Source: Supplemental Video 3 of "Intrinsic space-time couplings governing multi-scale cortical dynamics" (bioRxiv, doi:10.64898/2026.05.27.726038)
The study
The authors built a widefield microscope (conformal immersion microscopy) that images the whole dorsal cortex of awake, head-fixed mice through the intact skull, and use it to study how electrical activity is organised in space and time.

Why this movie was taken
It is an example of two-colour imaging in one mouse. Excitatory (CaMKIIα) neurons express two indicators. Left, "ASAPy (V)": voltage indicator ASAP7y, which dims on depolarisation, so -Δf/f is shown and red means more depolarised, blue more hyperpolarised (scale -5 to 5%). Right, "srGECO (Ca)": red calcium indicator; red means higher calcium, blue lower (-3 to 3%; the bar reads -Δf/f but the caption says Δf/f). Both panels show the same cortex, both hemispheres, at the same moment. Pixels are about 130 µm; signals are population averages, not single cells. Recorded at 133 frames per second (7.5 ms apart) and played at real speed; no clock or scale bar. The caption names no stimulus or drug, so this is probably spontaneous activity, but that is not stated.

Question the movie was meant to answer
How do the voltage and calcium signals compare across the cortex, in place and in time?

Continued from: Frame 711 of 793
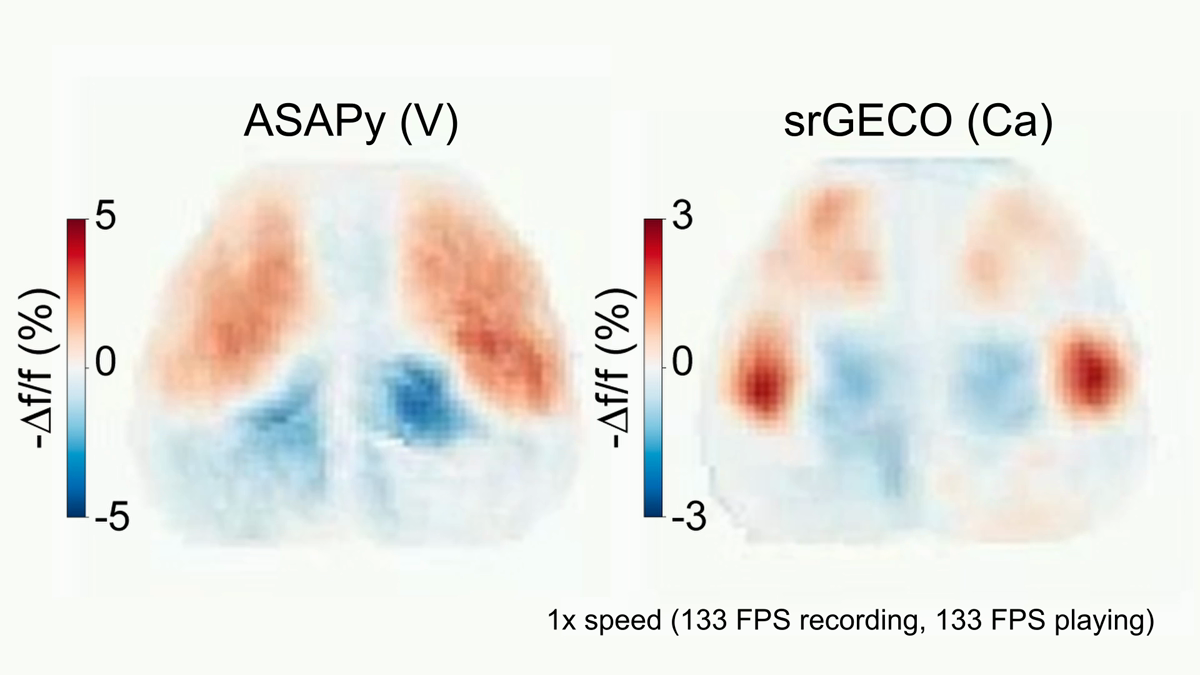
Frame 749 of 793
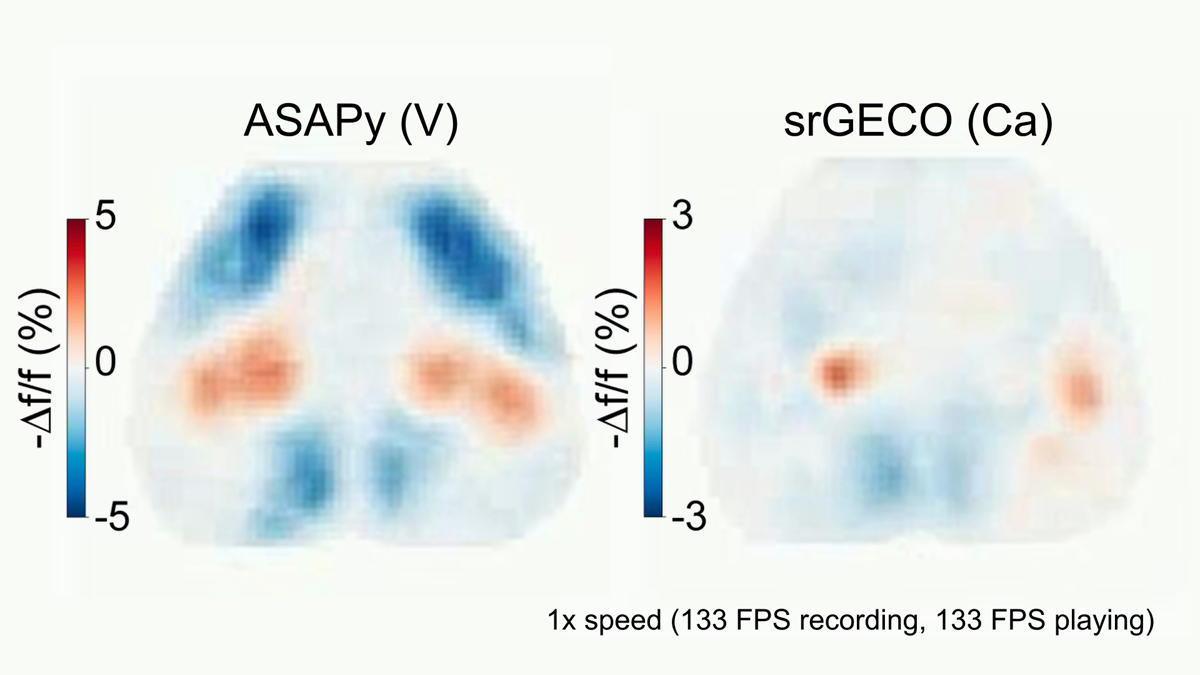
Excitatory neurons of the frontal-anterolateral strip and central cortex have run through another burst of deep alternation, and the strip is low again while activity restarts behind it. After about half a second of mild depolarisation, the strip dipped, rebounded as central and medial posterior cortex fell, dropped together with paired central foci, rebounded strongly, and sank close to the bottom of the scale. It then depolarised while the central foci stayed hyperpolarised, and has now reversed: paired central and lateral foci are depolarised, frontal cortex is low, and medial posterior cortex, probably retrosplenial, has hyperpolarised. Separately timed thalamocortical drive probably restores somatosensory areas and frontal ones in turn.

Calcium followed the foci and the strip in the same alternating order: central calcium fell after each central trough while strip calcium rose after the strip's depolarisation. Now it is rising in one central focus and one lateral focus of the other hemisphere, though voltage is depolarised at both sites on both sides; timing or unequal threshold crossing could explain that. In the strip it has only returned to baseline. Earlier, after the previous burst, calcium rose across nearly all cortex for about 0.2 s with little voltage, perhaps rebound spiking, filtering or shared non-neuronal signal.

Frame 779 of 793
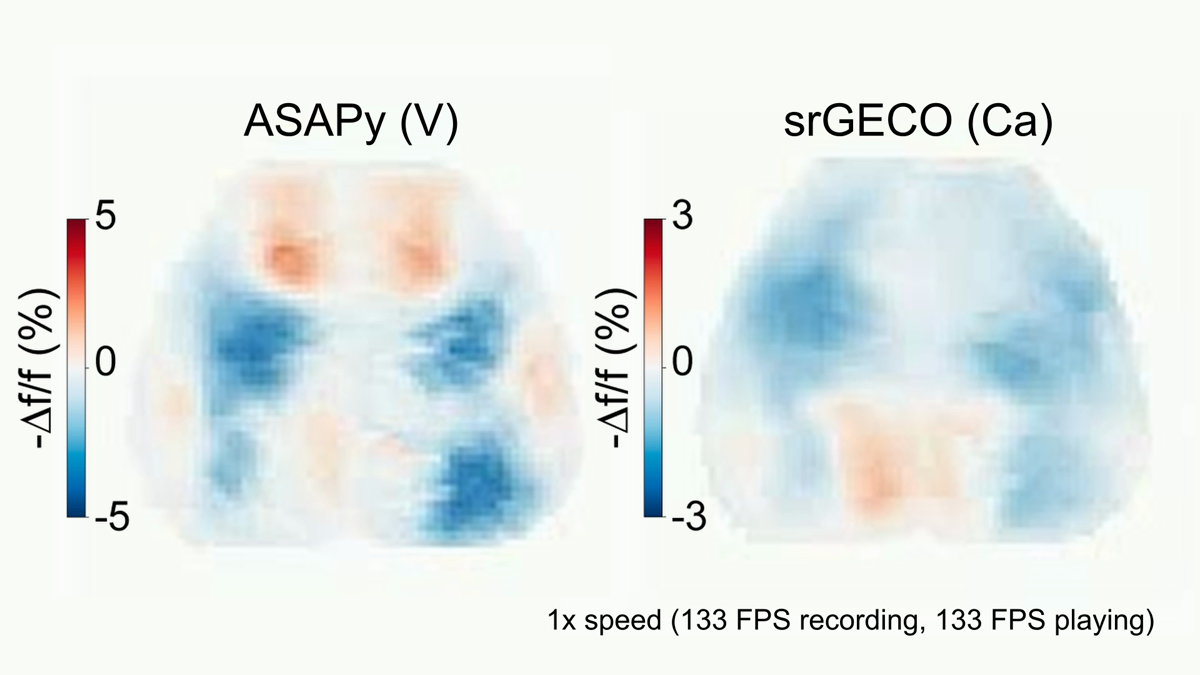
Excitatory neurons of central and anterolateral cortex have fallen into a bilateral trough while medial frontal cortex depolarises. After the frontal recovery, ASAP7y showed about half a second of broad, mild depolarisation, strongest in the strips and central areas. Posterior cortex then split between hemispheres: probable visual cortex hyperpolarised on one side while its partner depolarised, and about 0.3 s later that partner was the deeper of the two. Separate thalamic or local drive can therefore override the usual callosal coupling.

srGECO surged in both central foci two movie frames after their depolarisation, so the earlier one-sided calcium was mostly a difference in timing. Calcium then faded over a few tenths of a second, and a later, mild rise favoured the same central side on which depolarisation had been more lasting. Calcium now dips with the central trough and in the hyperpolarised visual area, more on the side where the voltage is lower. Medial posterior calcium fell on both sides during a mainly one-sided voltage trough, and now rises with little depolarisation, leaving unseen phases, filtering or non-neuronal signal possible.

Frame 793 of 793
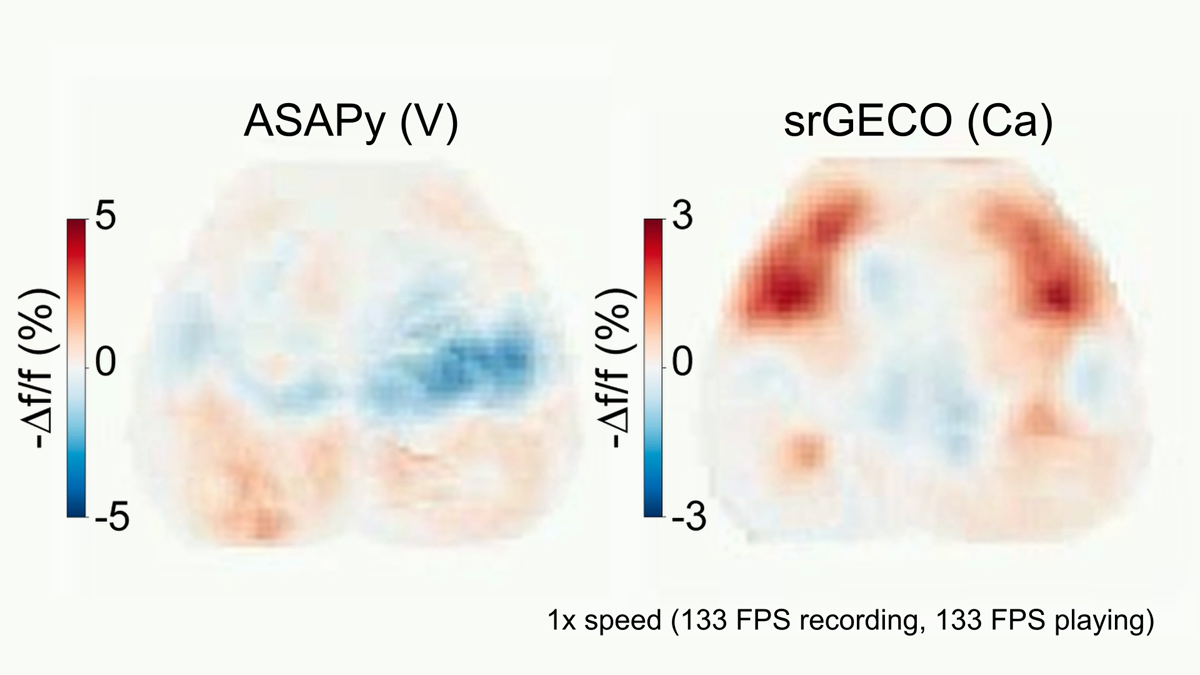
Excitatory neurons of the frontal-anterolateral strip have completed another large cycle, which has now collapsed. From depolarisation, the strip fell to the bottom of the scale on both sides around a depolarised central core. One hemisphere then began to recover first, so the trough looked one-sided, before both strips depolarised strongly and central cortex dipped and rebounded behind them. ASAP7y is now near baseline in the strip, a central band is hyperpolarised, much more in one hemisphere, and posterior cortex is mildly depolarised. Thalamocortical drive probably returned to both sides, then failed unevenly in central areas.

Calcium clearly outlasts voltage here. srGECO fell almost equally in both strips, which fits the bilateral trough of one image before, then rose with the depolarisation to more than 2%, the strongest strip signal of the movie. It extended into central cortex on the more strongly depolarised side, and is declining but still high. This fits spike-driven entry followed by slower clearance. The visual area that had depolarised alone gained calcium later, as its voltage fell. Vessel-like lines in the voltage map leave some blood or motion contribution possible. Across the movie, calcium most often repeats the voltage map about two movie frames later, except in broad and posterior events.

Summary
Excitatory neurons across the dorsal cortex sum synaptic input into membrane potential, which ASAP7y reports, including subthreshold changes. When enough of them spike, calcium enters, and srGECO reports it later and more smoothly. Shared thalamic drive and callosal axons probably keep the hemispheres in step.

Each movie frame probably stands for about 33 ms, not 7.5 ms, because companion movies imply a file running near 30 frames per second; the cortex is then seen for about 24 s. Activity came in bursts separated by quieter spells of up to a second or more. In bursts (around frames 101-135, 201-213, 237-255, 285-350, 425-443, 469-493, 631-657, 697-711, 731-749 and 781-793), a frontal-anterolateral strip swung between deep bilateral troughs and rebounds, often in opposite phase to central, probably limb sensorimotor, cortex. From frame 285 the strip oscillated regularly, about 0.27 s per cycle or near 4 Hz. Near frames 543-557 medial posterior and visual cortex ran their own swings. Hemispheres usually agreed but differed in depth, and in visual cortex sometimes even in sign (frame 769).

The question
Largely answered for frontal and central cortex. Voltage and calcium use the same areas, and calcium repeats the voltage map about two movie frames, roughly 65 ms, later. The match is best at that step in most intervals, reaching a correlation of about 0.85 during the strip's rhythm. Frame 329 shows it: strip calcium is at a peak as voltage fades. In frame 637 calcium outlines the patches that were hyperpolarised just before, and in frame 793 it outlasts the collapsed depolarisation. Deeper troughs give deeper calcium dips on average, and side-to-side differences in voltage predict later differences in calcium. Frame 285 also shows shared place: both signals dip in the strip. Retrosplenial cortex, and the broad calcium surges, match voltage poorly. The file shows only some of the recorded images, so the lag is approximate; cross-correlating the original traces by area would fix it.

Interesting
1. The strip has a rhythm near 4 Hz that alternates sharply with central cortex (frames 135, 329, 711). In other awake mice, 5 Hz voltage bouts were found in visual and retrosplenial cortex but not in motor or barrel areas [PMC12894671]. I am confident of the pattern, less of its true frequency and not of its cause. Silencing matching thalamic nuclei, with licking and whisker tracking, would test it.

2. Broad or posterior calcium surges last about 0.2 to 0.5 s with little matching voltage (frame 73, and before frames 285 and 425). Several follow the end of a burst. A vessel-like midline pattern in the voltage map moves opposite to cortex-wide calcium. Blood shading can mimic activity in wide-field imaging [PMC12119086], so I think a vascular or motion part is likely, with spiking not excluded. Electrodes there, plus calcium-insensitive red and voltage-insensitive fluorophores, would separate these.

3. Hemispheres share events yet differ in depth and timing, and the deeper side changes (frames 371, 493, 793). Because calcium later shows the same asymmetry, it is probably neuronal and not unequal expression; local circuits may shape shared drive, or one-sided movement may contribute. Paw and whisker video with reversible callosal silencing would test it.

